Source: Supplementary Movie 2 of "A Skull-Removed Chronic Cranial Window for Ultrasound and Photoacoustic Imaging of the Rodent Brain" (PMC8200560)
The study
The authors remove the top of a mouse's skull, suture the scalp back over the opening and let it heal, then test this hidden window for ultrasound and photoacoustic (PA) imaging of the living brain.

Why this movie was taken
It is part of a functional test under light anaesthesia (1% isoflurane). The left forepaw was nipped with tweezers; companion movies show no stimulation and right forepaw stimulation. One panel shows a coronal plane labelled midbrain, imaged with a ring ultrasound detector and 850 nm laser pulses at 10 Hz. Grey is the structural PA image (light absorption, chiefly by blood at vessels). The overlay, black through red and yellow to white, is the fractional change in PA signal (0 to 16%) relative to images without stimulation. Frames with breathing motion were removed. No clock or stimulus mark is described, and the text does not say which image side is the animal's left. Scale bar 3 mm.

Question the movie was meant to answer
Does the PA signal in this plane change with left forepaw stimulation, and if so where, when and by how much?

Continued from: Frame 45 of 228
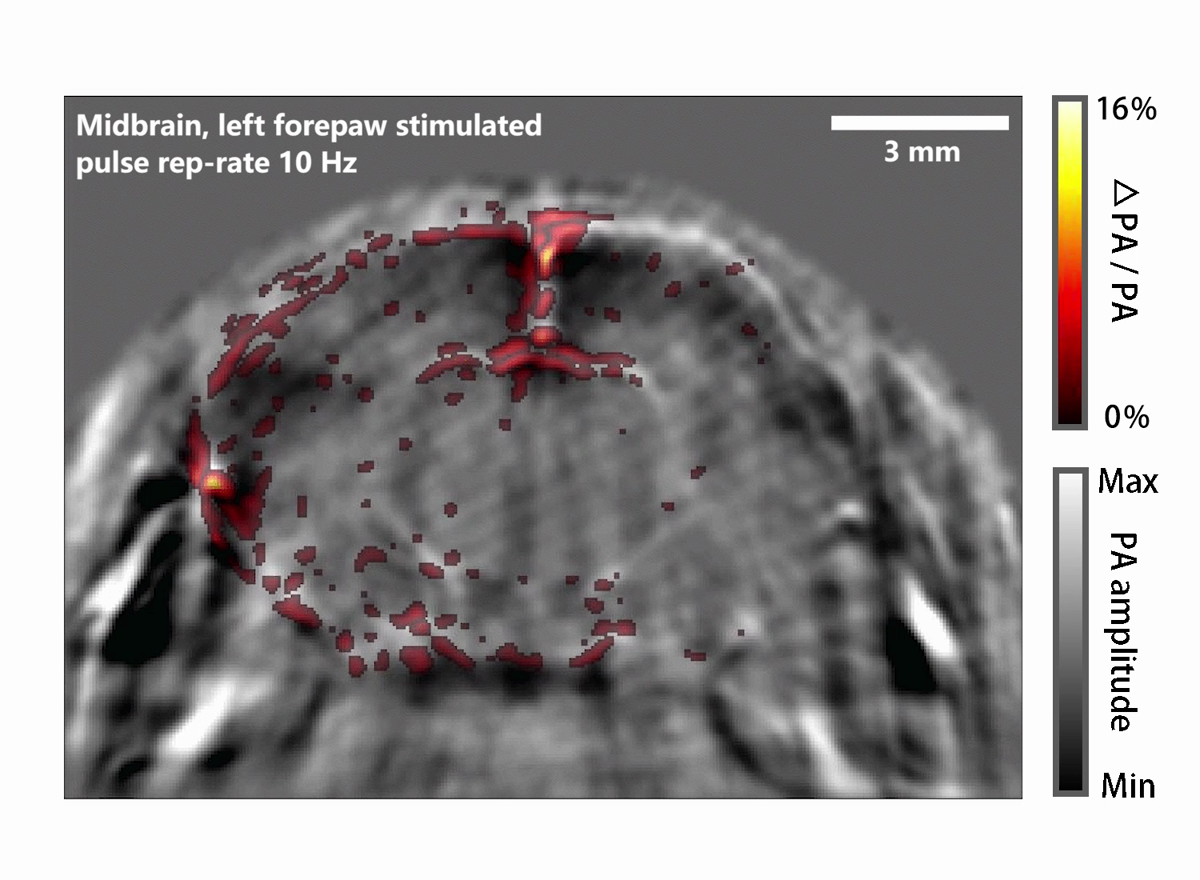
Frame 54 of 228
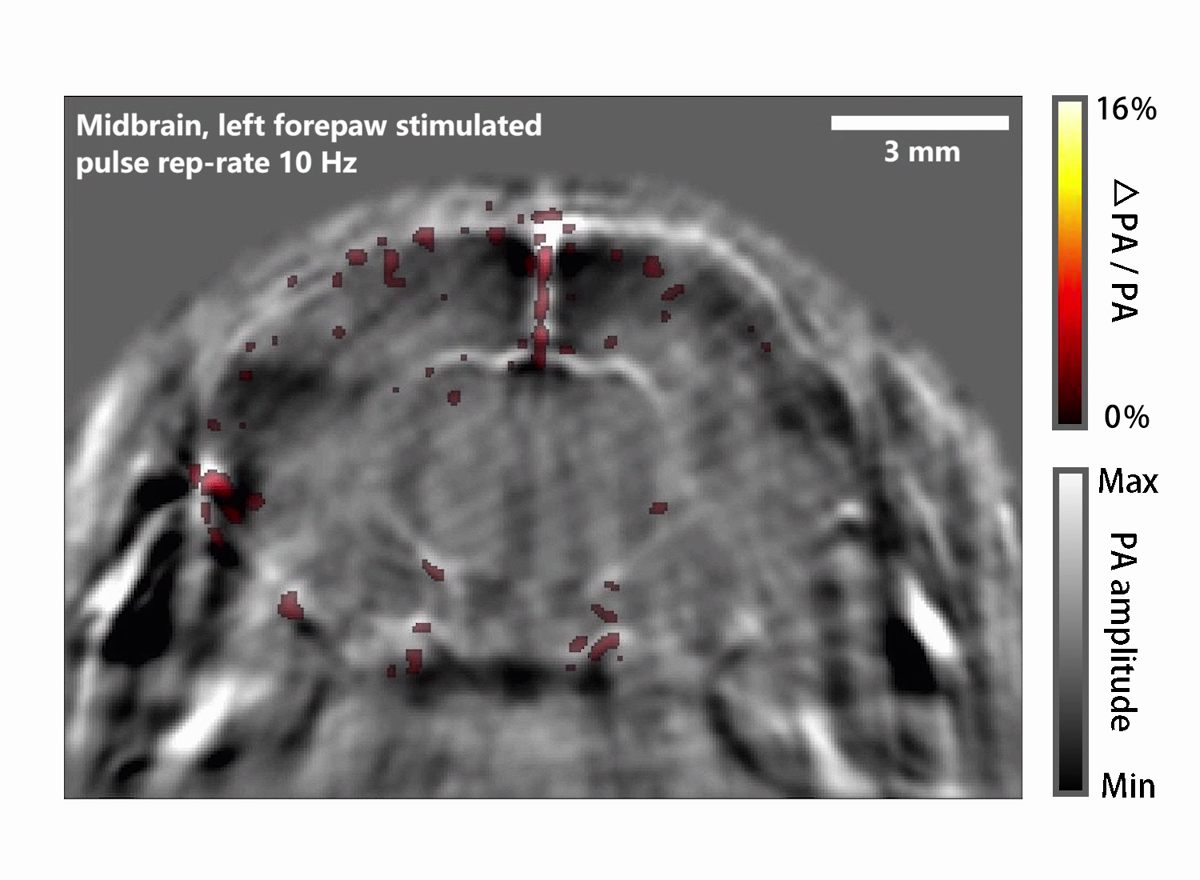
The hemisphere-wide rise in blood signal does not last: it weakens, returns with nearly the same outline, then collapses in a single new image. On its return, the probable sagittal sinus and lateral vessel again reach roughly 11-12%, and the arch, cortical surface and basal patches refill. By the end, the arch is almost back at reference and the cortical strings are specks. Four images thus run strong, weak, strong, weak, and a dilated vascular bed should not switch off and on in tenths of a second.

The recurring outline means that the same vessels respond each time, all mainly in one hemisphere. Repeated movement with the nip, a pulse sampled at different phases, or a steady vascular gain seen through a varying head position could each do this. Paired bands along the arch do not decide between them, since a stronger PA signal also raises a vessel's bright core and dark borders.

What remains differs: a thin, continuous gain runs along the column's centre, and the lateral vessel holds roughly 6%. A centred gain fits added or better-oxygenated blood more readily than sideways displacement, but it is weak and could be flicker.

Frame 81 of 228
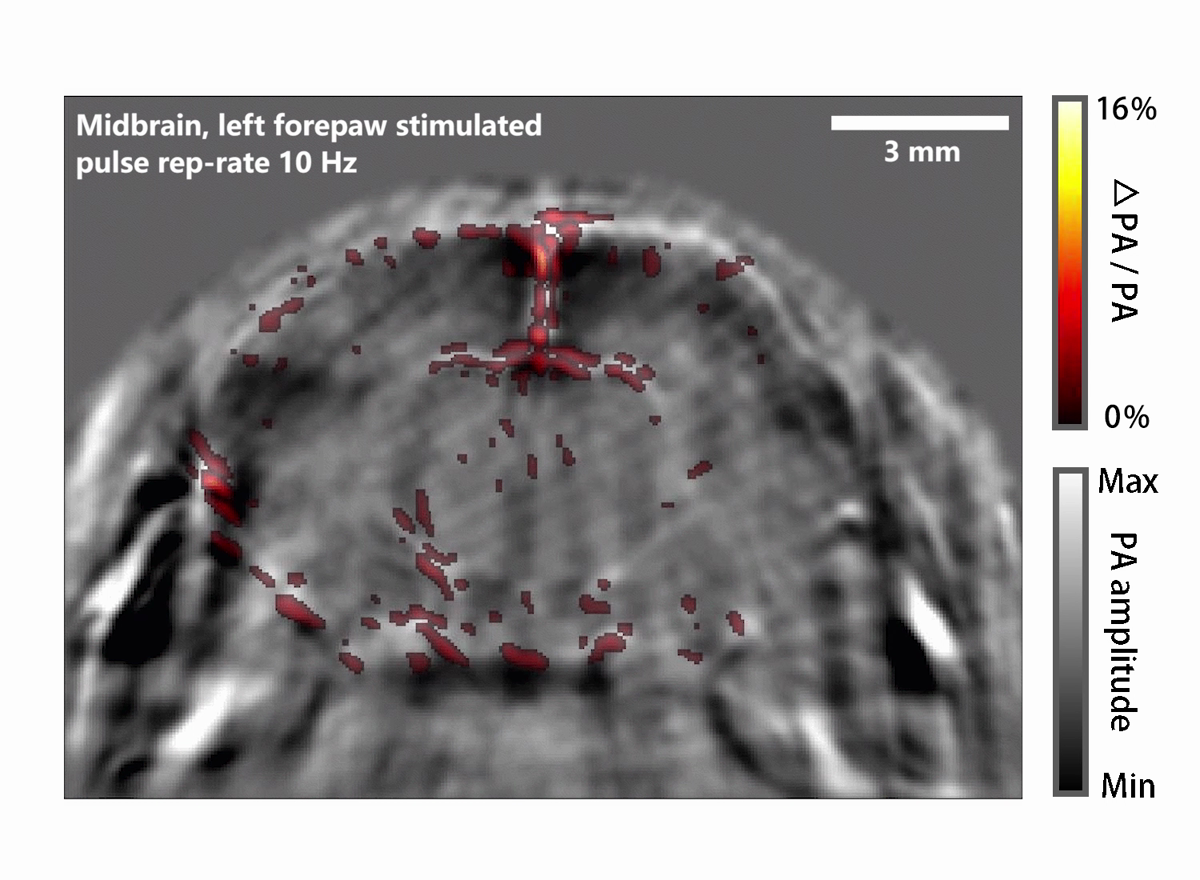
The brain's blood signal swings twice more between near-reference and a broad rise, so this interval adds repetition rather than a sustained forepaw response. The gain first fades to remnants at the probable sagittal sinus and lateral vessel, then returns in the sinus, arch, cortical surface and base together for two images. It later disappears almost completely for two images and rebuilds in one. That near-total loss shows that the gain along the column's centre and in the lateral vessel was not persistent added or better-oxygenated blood.

The rebound reaches roughly 7-9% in the sinus and upper midline column. It now includes more deep specks and an oblique string, probably along a vessel bordering the midbrain. Cortical gains still favour one hemisphere, but the arch and base respond on both sides. Activated midbrain tissue would need a coherent, lasting increase, which these patches do not show; the deep specks come and go with the vessels. The section-wide loss and return is far larger than the flicker of the unstimulated companion, so it is probably tied to the stimulation, through movement or a rapid blood-volume pulse rather than slow dilation.

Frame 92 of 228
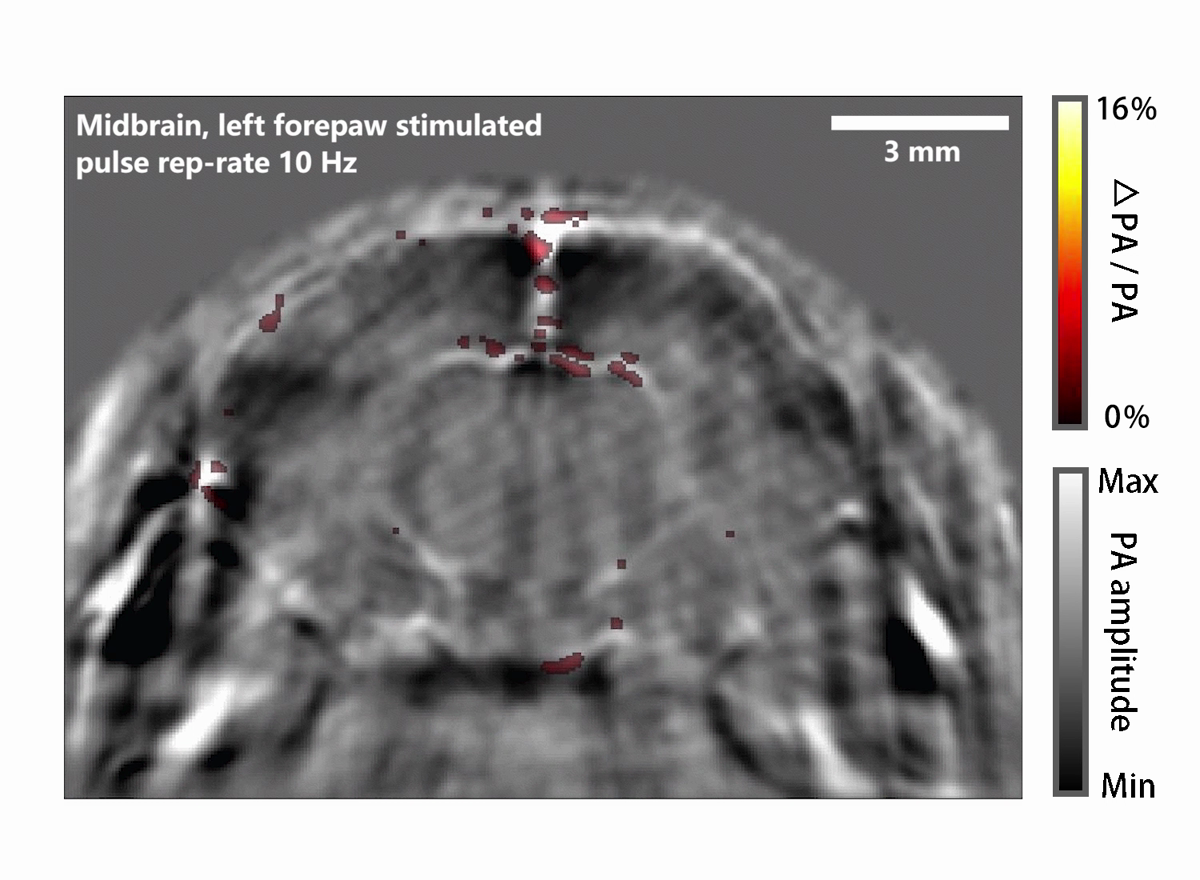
The blood signal dips, rebuilds along one hemisphere and falls almost to reference, adding another rapid cycle rather than a lasting forepaw response. In the rebound, the lateral vessel and upper midline reach roughly 10%, and the same-side cortical surface fills into strings. Basal patches and cortical strings then thin while the column and lateral vessel briefly hold at about 7%, before these too fade to remnants. The arch's last signal shifts from its centre mainly toward the opposite hemisphere, so the vessels do not simply scale up and down together and one recurring tilt is too simple.

The whole sequence takes four new images, each held for two or three movie frames: perhaps 0.4 s, plus any removed breathing frames. Swings this large between successive images are too quick for arteriolar dilation; movement during the nip or a sparsely sampled cardiac pulse fits them better. Neither disturbed the unstimulated companion by more than about 1.5%, so the nip or its handling probably enhances them. The deep midbrain shows no coherent gain.

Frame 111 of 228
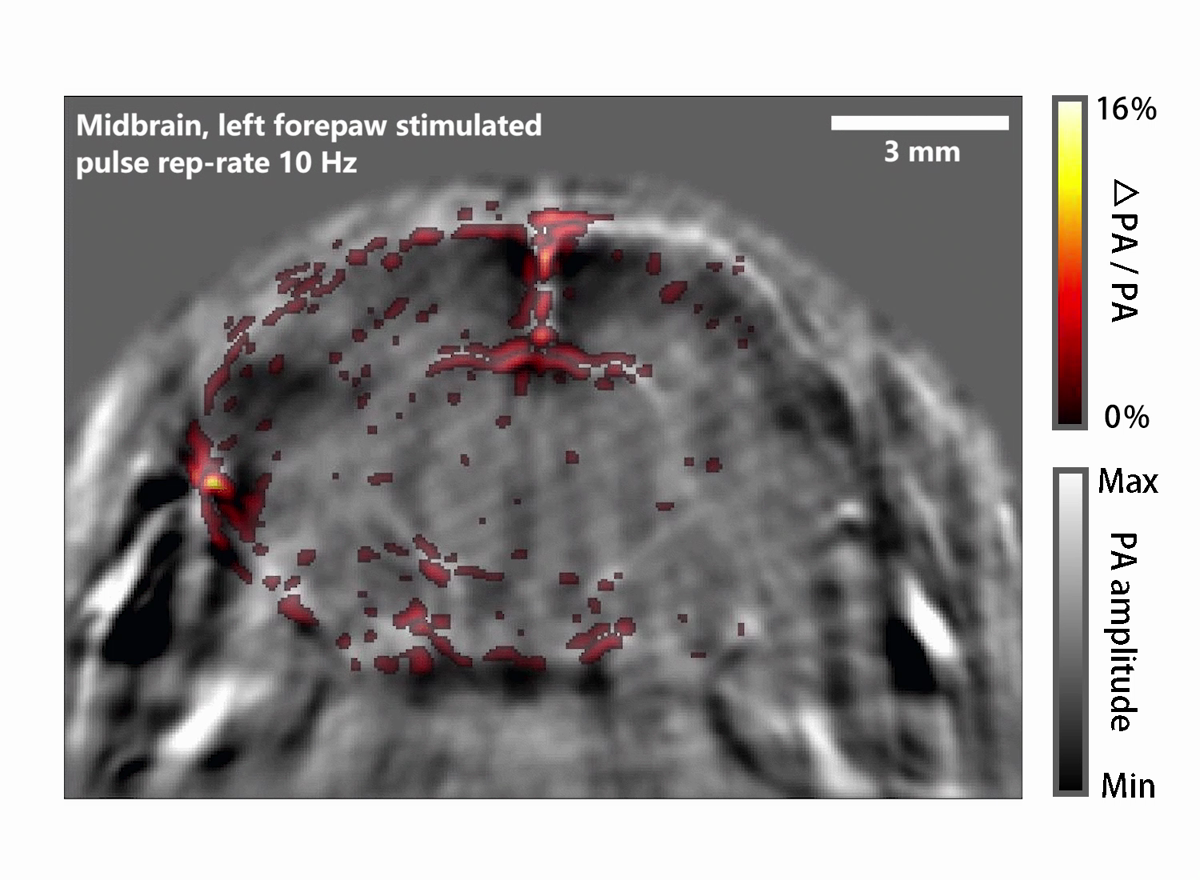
The blood signal runs through three more rises, each separated by a fall, and the last is the broadest and has only just appeared when the interval ends. After a near-total loss, the first lifts the lateral vessel, the midline column and the same-side cortical surface, leaving most of the arch quiet, then fades back almost to reference. The second also brings in the arch and the brain base, drops by half in the next image while the column and lateral vessel hold near 5-7%, and gives way in one step to the third, which fills the arch on both sides and both halves of the base. The lateral vessel reaches roughly 12%, at or slightly above earlier peaks. Deep midbrain tissue carries only specks, so this is still not a focal forepaw response, and a vascular response would have to outlast earlier cycles.

The gain covers the lateral vessel's core and its dark border, so its whole PA signal may be strengthening through more absorption by blood or more light reaching it. The arch's paired bands could arise the same way. The arch's differing involvement argues against uniform laser-energy variation alone.

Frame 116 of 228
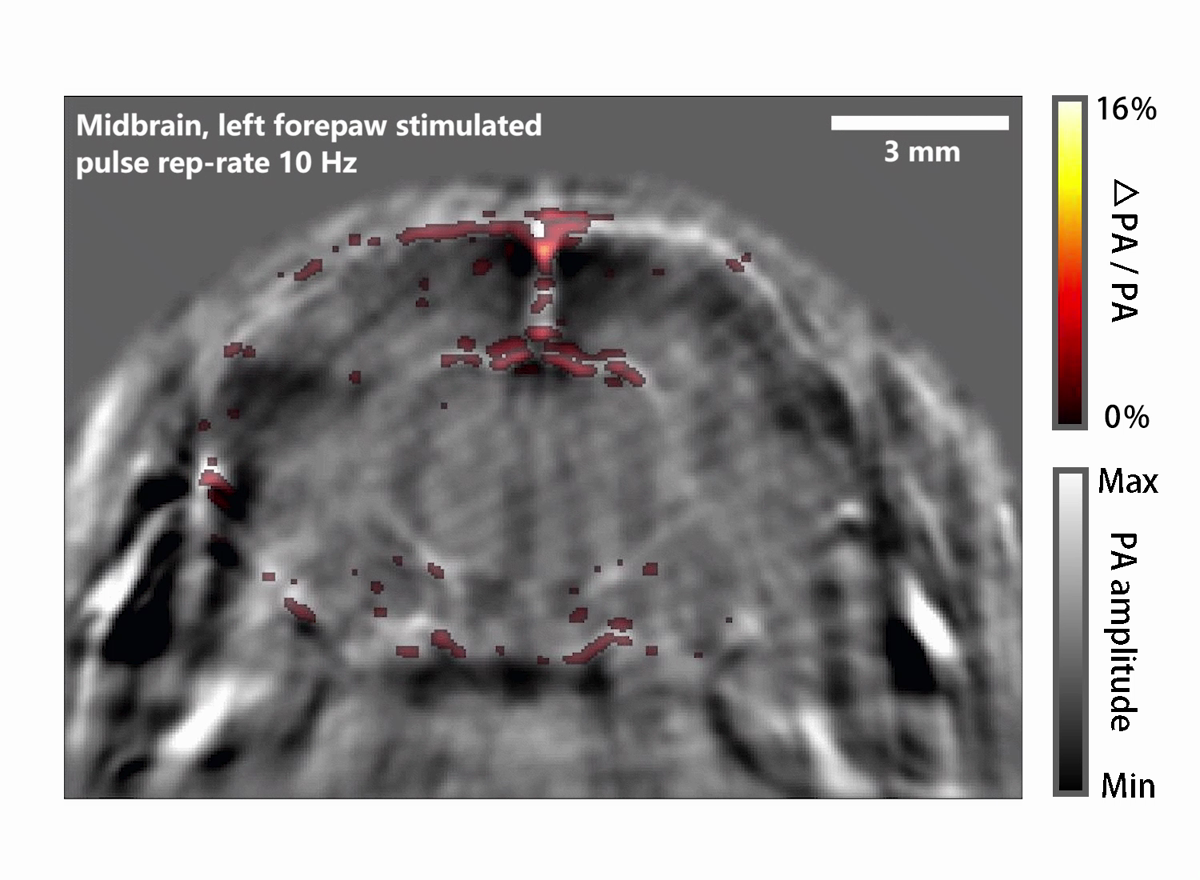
The broad rise in blood signal is mostly lost in one step, with the images before and after it each held over neighbouring frames, so this cycle has also failed to outlast earlier ones. The lateral vessel drops from roughly 12% to about 5%, most of the same-side cortical string and the deep specks disappear, and basal patches thin. Loss within one new image, perhaps 0.1 s unless breathing frames were removed, is too abrupt for arterioles to constrict or veins to drain.

The fall is uneven. The probable sagittal sinus stays near 9%, the adjoining dorsal surface remains raised, and the arch keeps gains on both sides of the midline, so a uniform drop in laser energy explains it poorly. The section has passed from a one-sided pattern to a midline one in a single image. A blood pulse reaching the two beds at different phases could do that; so could a tilt or a shift of the imaging plane, which need not leave a mark at vessel edges. The fixed structural picture behind the signal cannot show which. Neither the cortex nor the midbrain retains a distinct forepaw response.

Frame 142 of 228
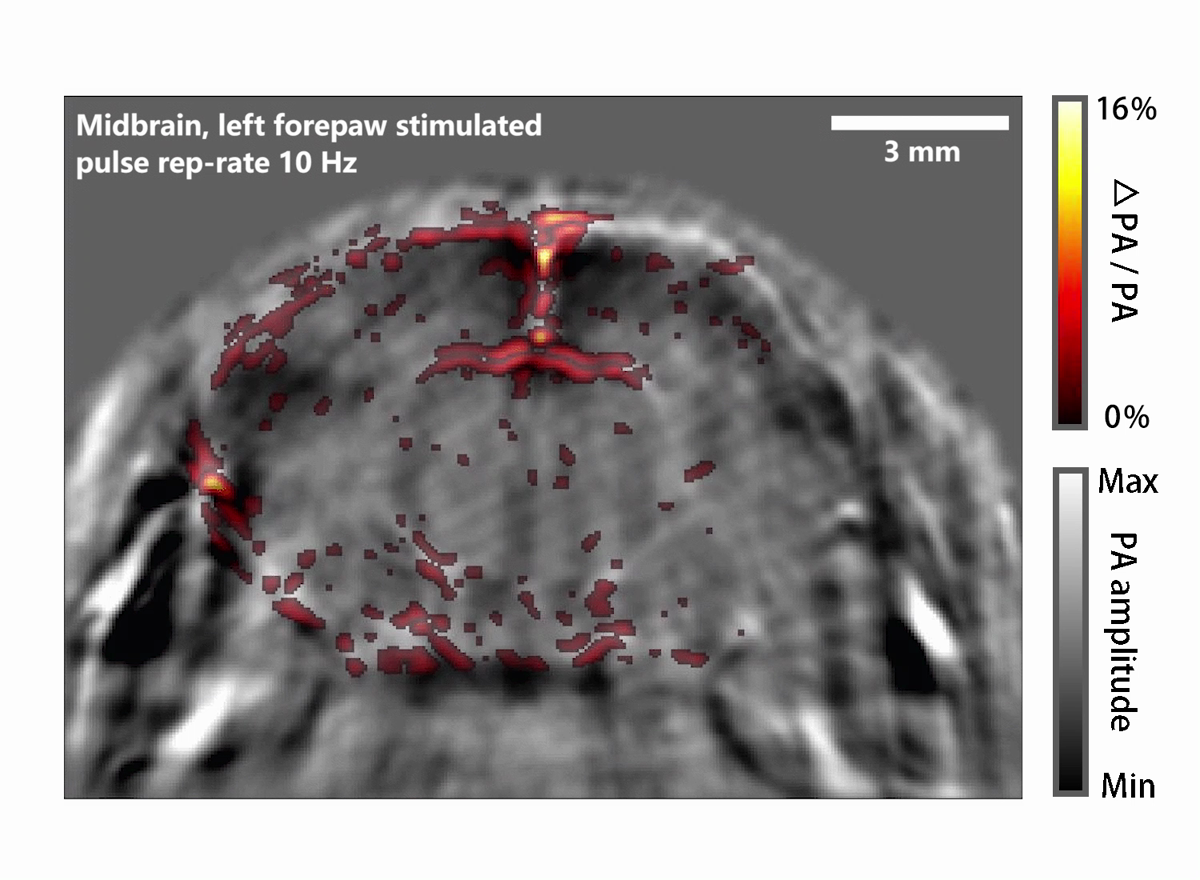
The blood signal dwindles, makes one partial rise, flickers weakly and then jumps to the broadest gain so far, but the vessels still do not hold a gain as a forepaw response should. After falling to a sinus and midline remnant, the signal partly rebuilds in the midline, arch, lateral vessel and base, then drops almost to reference. It stays low for several images, with small gains in the sinus, midline column and lateral vessel, before jumping in a single new image. The probable sagittal sinus and lateral vessel now reach roughly 11%, and the raised area grows about fourfold.

The jump fills the arch across the midline, the base on both sides and the same favoured cortical surface, while the opposite cortex and midbrain gain mainly specks. A growing vascular response should raise the low points too, yet they stay near reference. Resting pulsation and laser noise are unlikely to be enough, since the unstimulated companion never exceeds about 1.5%. Movement linked to the nip or a brief, enlarged blood-volume pulse therefore explains the swings better.

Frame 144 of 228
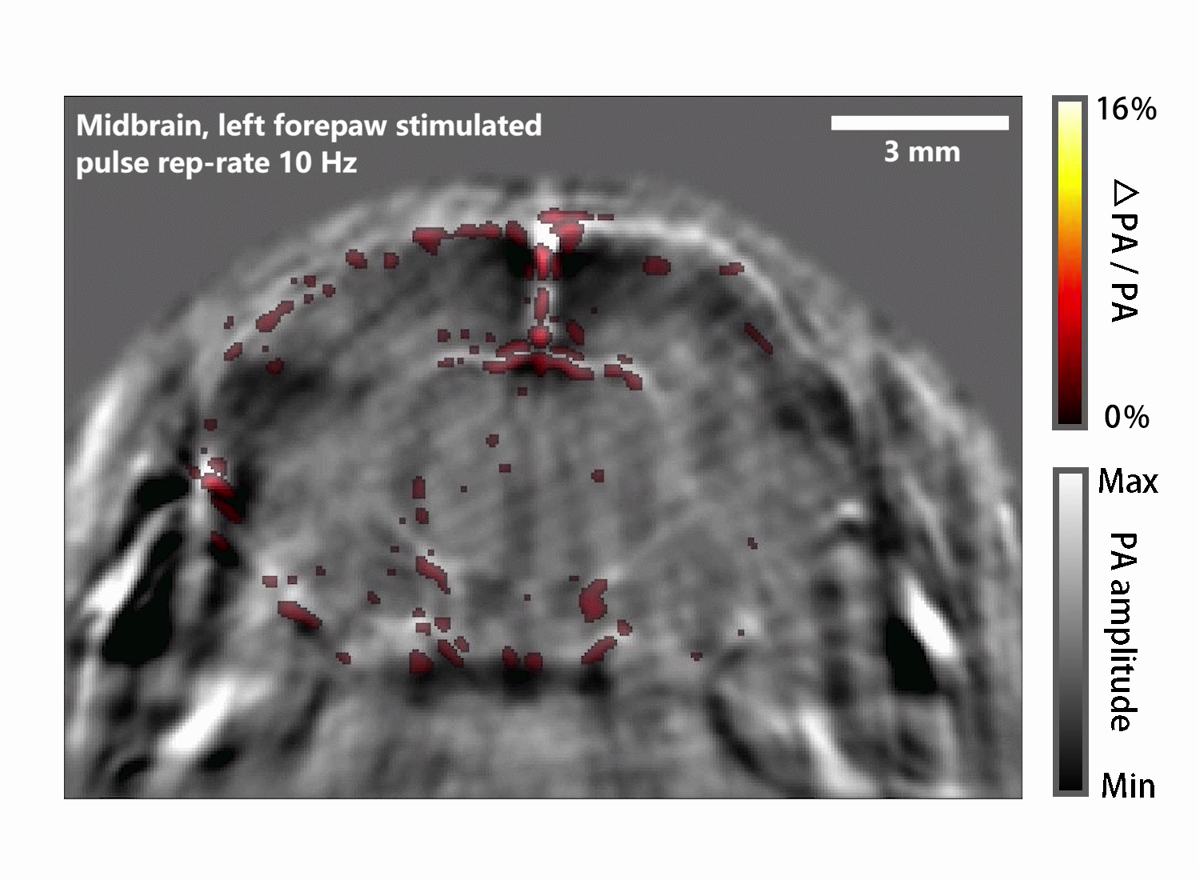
The latest broad rise in blood signal collapses in one step after being held unchanged for a frame, so this peak also fails to persist as a forepaw response would. The lateral vessel drops from roughly 11% to 5-6%, with its remaining gain mainly along its lower, medial part. The favoured cortical surface breaks into specks, and the arch shrinks toward its midline centre while basal patches thin.

The loss is uneven. The probable sagittal sinus keeps gain only around its upper margin and one flank, while the midline column below it holds roughly 5-6%. At an earlier collapse the sinus was the best-preserved vessel, so no fixed order of vascular drainage links these falls. Constriction of a shared arterial supply would be slower and more orderly. A brief blood-volume pulse caught at a different phase, or a head movement with the nip, remain the better candidates, and the images do not separate them. The midbrain's specks thin along with the vessels, some appearing in new places, so they mark no activated region.

